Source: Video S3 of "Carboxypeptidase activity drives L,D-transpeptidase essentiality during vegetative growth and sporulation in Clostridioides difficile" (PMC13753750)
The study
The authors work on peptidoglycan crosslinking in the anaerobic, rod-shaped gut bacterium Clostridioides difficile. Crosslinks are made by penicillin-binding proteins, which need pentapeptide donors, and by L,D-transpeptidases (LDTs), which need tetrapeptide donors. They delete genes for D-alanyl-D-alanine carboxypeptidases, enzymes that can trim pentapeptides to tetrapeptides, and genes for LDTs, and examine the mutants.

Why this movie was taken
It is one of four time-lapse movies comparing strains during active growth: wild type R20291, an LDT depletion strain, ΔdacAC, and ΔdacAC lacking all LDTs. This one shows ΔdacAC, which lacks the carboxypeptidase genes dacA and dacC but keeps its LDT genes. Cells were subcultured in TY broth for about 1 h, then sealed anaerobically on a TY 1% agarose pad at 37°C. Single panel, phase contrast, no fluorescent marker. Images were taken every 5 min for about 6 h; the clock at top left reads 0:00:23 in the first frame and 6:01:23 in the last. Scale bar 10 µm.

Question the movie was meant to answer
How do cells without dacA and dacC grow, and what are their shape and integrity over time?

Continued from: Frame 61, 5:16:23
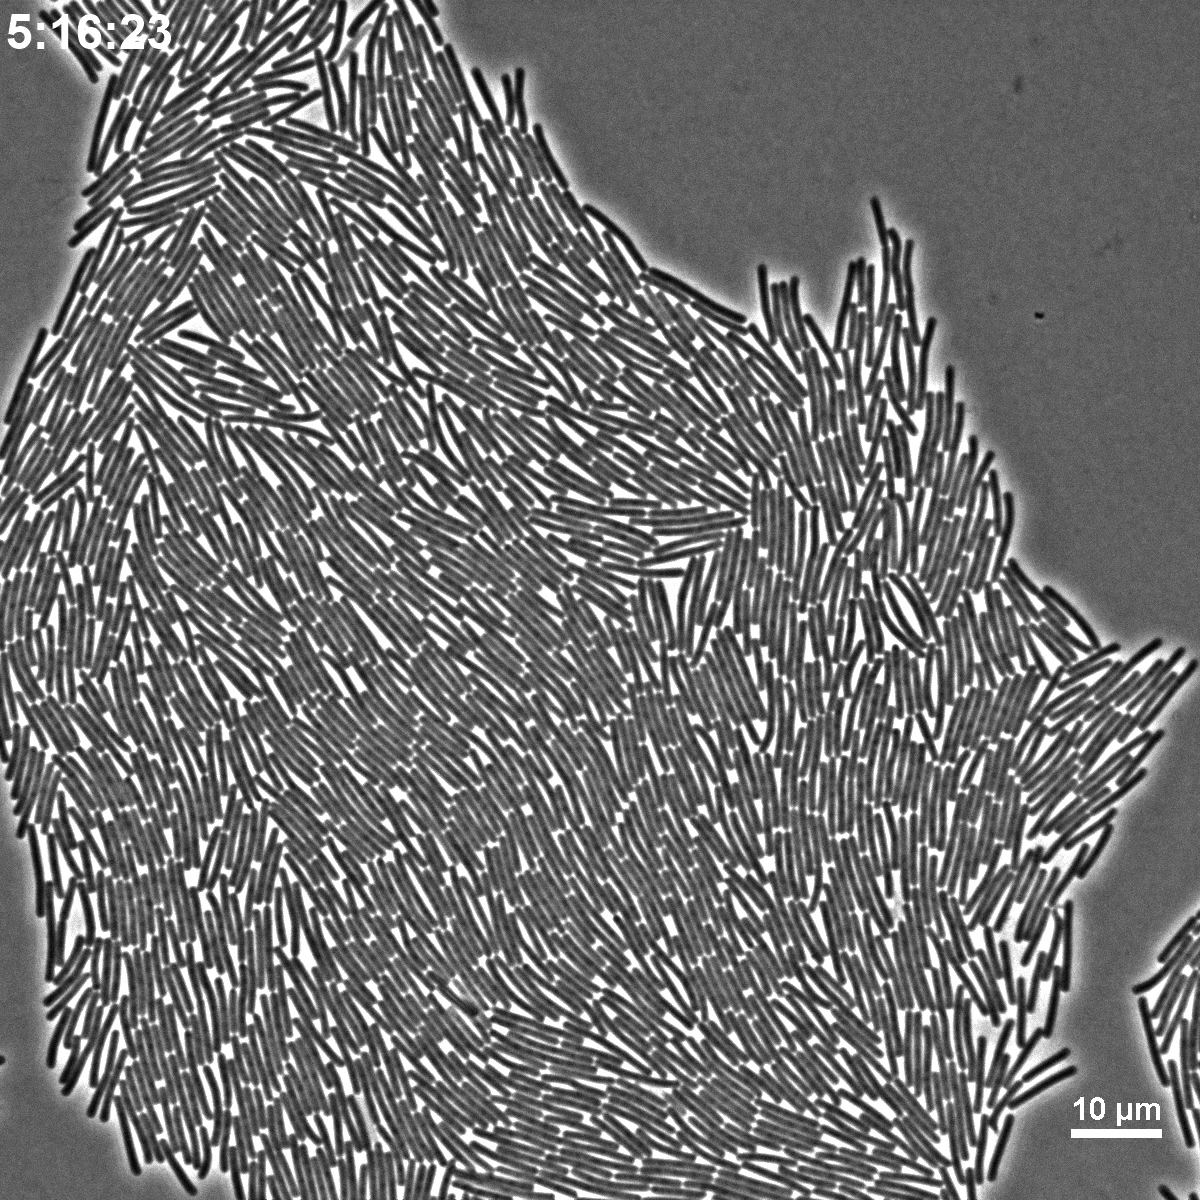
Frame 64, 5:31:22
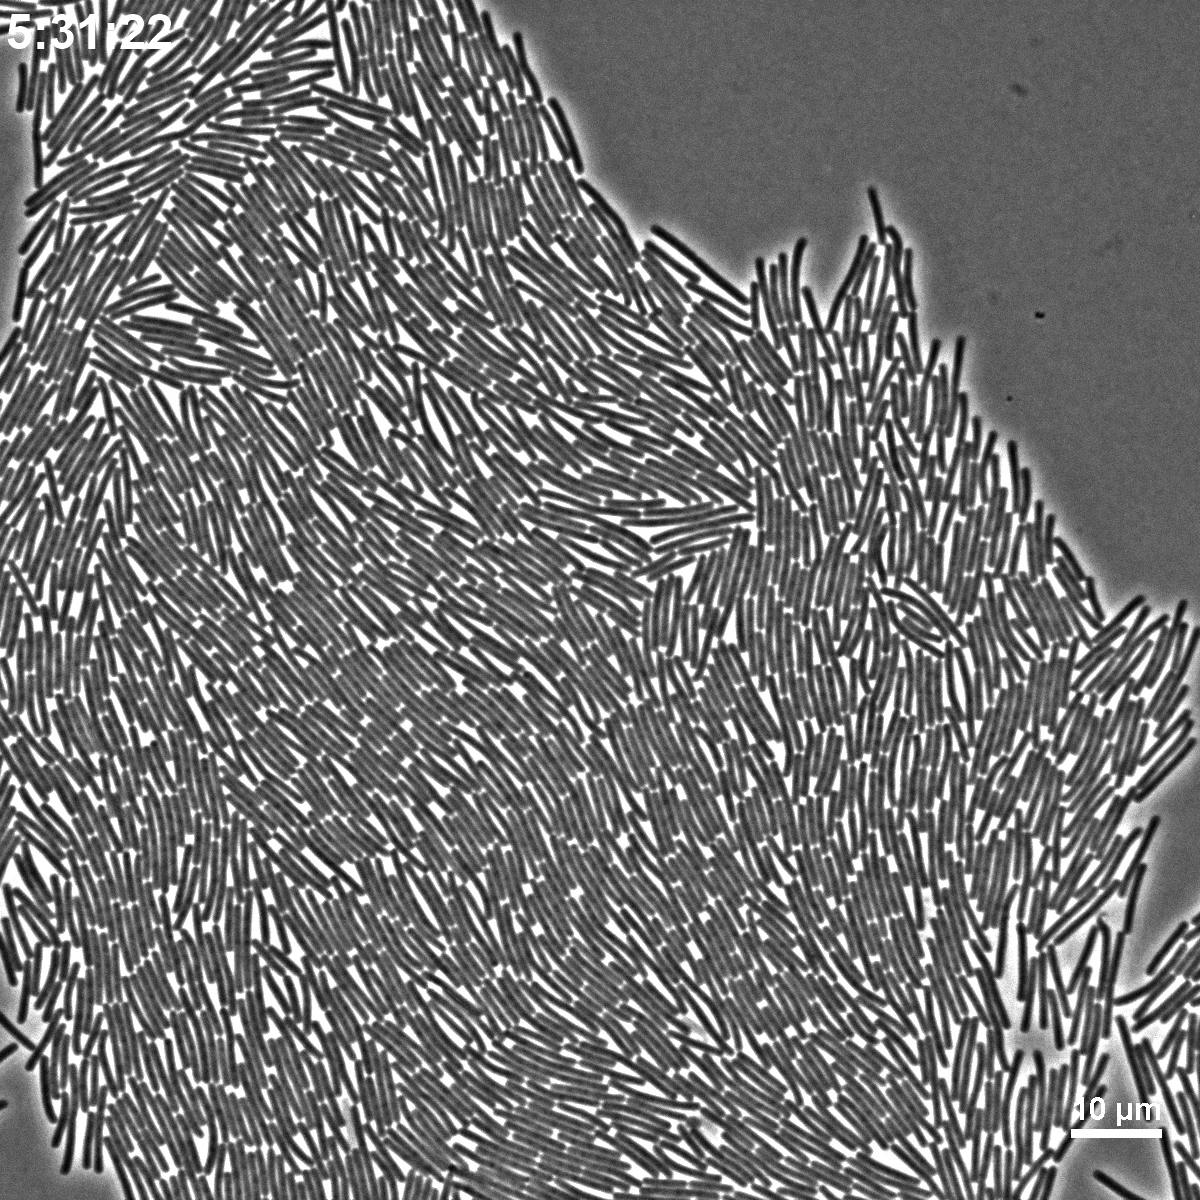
The mutant's sheet is still growing throughout its interior, though more slowly than before: packed regions expand at rates that would double their area in roughly 70–95 minutes. Displacement increases with distance from a nearly stationary junction between the column and the arched family, from almost nothing there, through about 2–3 µm midway, to about 4–5 µm in the left-hand wedge and the edge beyond it in fifteen minutes. Ranks across the sheet are therefore probably elongating, each carrying those outside it.

The lower right flank advances about 6–7 µm and reaches the neighbouring colony, and another colony touches the lower left. The flank pocket I called filled stays loose: its rods splay and separate lengthwise, leaving a transverse gap. Little lateral support there probably lets them slide and pivot at their poles instead of packing.

Inside the column, the bowed rods around the lens tilt together but stay bent and unbroken. Haze persists in a nearby gap, its origin still uncertain. Rods otherwise remain narrow and phase-dark, with no clear bulging or lysis.

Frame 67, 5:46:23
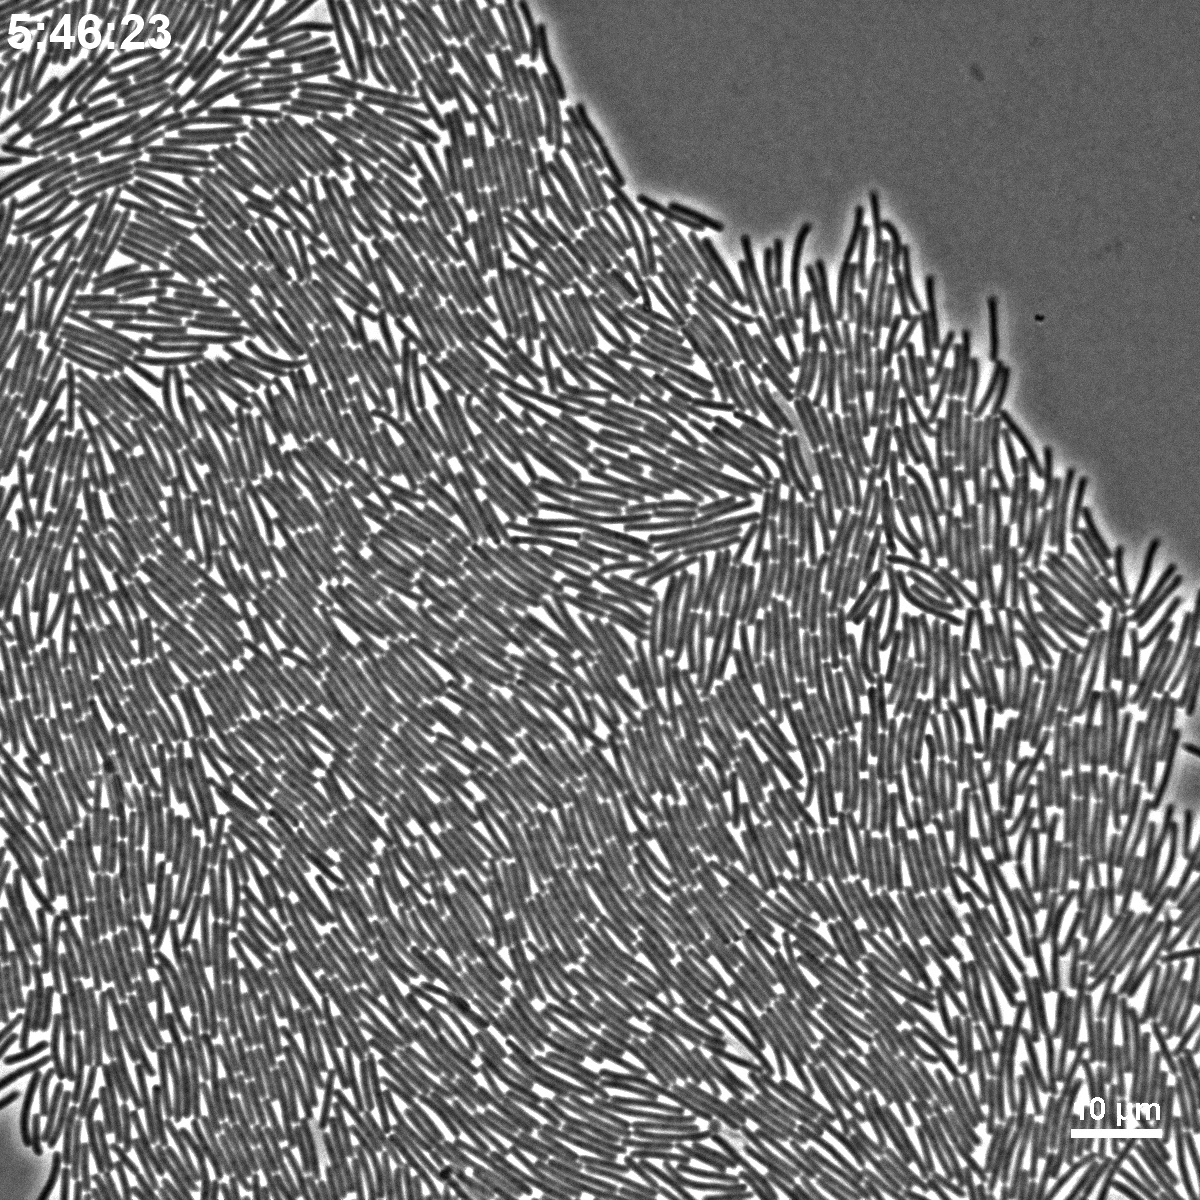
The mutant's sheet keeps growing and seals its flank pocket. The transverse gap reported last closes by 5:36, and the rest narrows to a slit by 5:41 and is mostly occupied by 5:46. Rods there swing into ranks and press against the neighbouring colony. On the left, the wedge of rods moves about 3 µm farther out, so interior ranks are probably still elongating.

Compression also comes and goes locally: rods in the arched family bow around a lens-shaped gap at 5:36–5:41, which largely closes by 5:46. The column's bowed rods stay intact.

Cell integrity is now less uniform. A pale streak about one rod wide and 9–10 µm long appears beside the arched family's tip at 5:46, where dark rods were tightly packed at 5:41. It is mid-grey rather than bright like the gaps between cells, so it is the best candidate so far for a ghost that has suddenly lost its dense cytoplasm, though out-of-focus or overlying material remains possible. A smaller pale area in the left-hand ranks lies in a triangular opening and is more likely bare agarose. Nearly all other rods stay narrow and phase-dark, so any lysis is rare.

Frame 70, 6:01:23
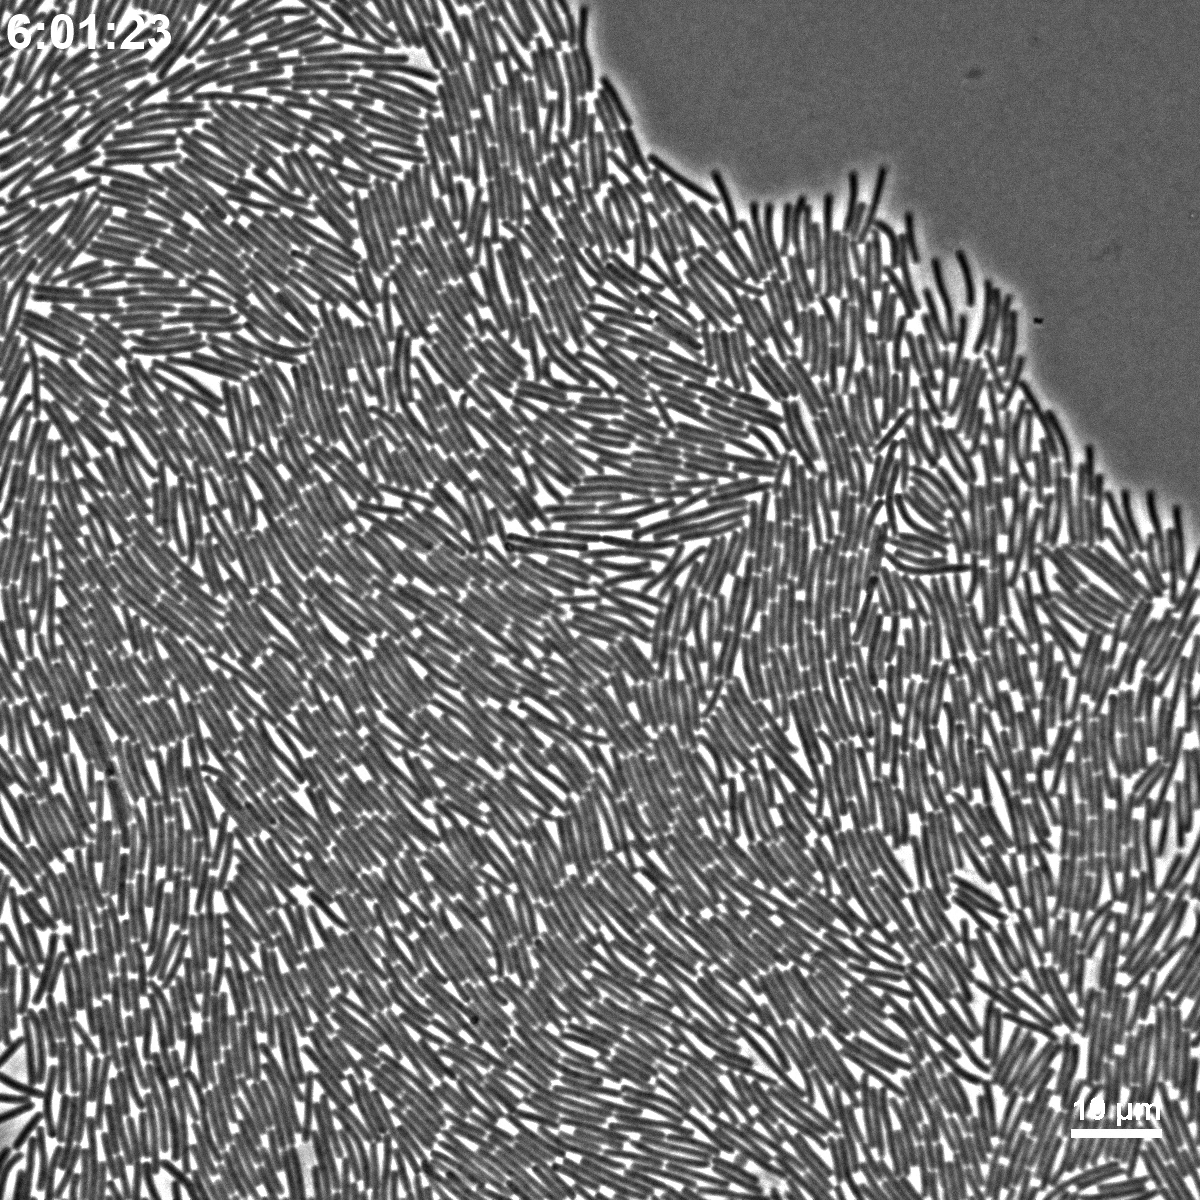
The mutant is still growing at six hours, but well below its early pace: most packed regions now expand at rates that would take more than an hour to double their area. The left-hand wedge shifts about 4–5 µm in fifteen minutes, the upper border advances roughly 3–4 µm, and the gap to the right-hand neighbour closes. The flank pocket I called sealed does not stay packed: gaps reopen along that boundary by 5:51, and a small group of rods lies crosswise by 6:01. Ranks growing in different directions probably pull apart and shear there. In the column, the lens distorts into a fan of strongly curved, unbroken rods.

The pale streak beside the arched family's tip brightens into a narrow slot that persists to 6:01. That fits a cell that has lysed, but does not prove it. Other pale patches persist, one in a slot along the flank and one in the lower sheet that travels with its ranks, so occasional lysis is likely.

Overall, cells without DacA and DacC elongate, divide, separate and stay narrow and mostly intact. Remaining LDTs, PBPs or both could support this; this strain alone cannot distinguish them, or show how closely it matches wild type.

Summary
Each rod grows by cutting and extending the peptidoglycan wall that resists turgor, then builds a septum and splits it to free two daughters. The ΔdacAC mutant did all of this throughout. Twelve intact rods elongated without visible lag. The longest divided at about 0:30, and every isolated rod had divided by 1:20. Tracked lineages and cells doubled in about 37–43 minutes through 3:46. After about 4:14 packed ranks grew more slowly: their area doubled in roughly 65–120 minutes in most regions, although rates varied from place to place.

Sisters often stayed end to end, then slid alongside each other, turning lineages into aligned ranks by 2:54. Families collided from about 2:10 and had merged by about 4:14. When their ends were blocked, ranks thickened, folded at joints or bowed. The resulting sheet filled its open bay by 4:48 and still expanded at 6:01. Whole interior ranks moved outward, so growth deep in the sheet probably helped drive the edge. Rods stayed narrow and almost all remained phase-dark. A few pale, roughly rod-sized patches, appearing from 4:58 on, could be lysed cells, but none was proven.

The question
Cells without DacA and DacC grow, divide, separate and stay as narrow, mostly intact rods for six hours, quickly at first and more slowly once packed. The movie answers this clearly for this strain. Frames from 0:00 to 2:07 show elongation and division, 4:01 shows continued growth in packed ranks, and 5:03 and 6:01 show that shape and integrity persist under crowding. I saw no sustained filamentation, bulging or clear lysis.

It only partly serves the wider comparison. The companion movies give context: wild-type cells in a late packed sheet grow at a similarly slow rate, whereas the LDT-depleted strain becomes bent and irregular and leaves obvious ghosts. One field per strain cannot reveal small differences from wild type. Phase contrast also cannot show donor length, crosslink type or whether PBPs, LDTs or both sustain the wall.

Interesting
1. Cells become shorter. Many are roughly 8–13 µm long at 2:07 but about 4–7 µm by 6:01, while growth slows. Division may outpace elongation as nutrients or space decline. Wild-type cells shorten too in the companion movie, so the trend is probably not caused by the mutation; its cause is untested. Segmenting cells with a membrane dye, with fresh medium flowing, would test whether nutrients set it.

2. Sister joints act as hinges. The right-angled cell at 2:07 later resolved into separate sisters, and compressed arms folded at probable joints. Incomplete septal splitting could leave a flexible link. I am moderately sure; septal dyes and hydrolase mutants could test it.

3. Rods in the column stay strongly curved without breaking, from about 5:03 to 6:01. The bend may be elastic, or growth under load may fix it into the wall. I am sure of the curvature, not its nature. Releasing curved cells into liquid, or growing them in curved microchannels, would show whether they straighten; comparing LDT mutants would test whether crosslink type matters.

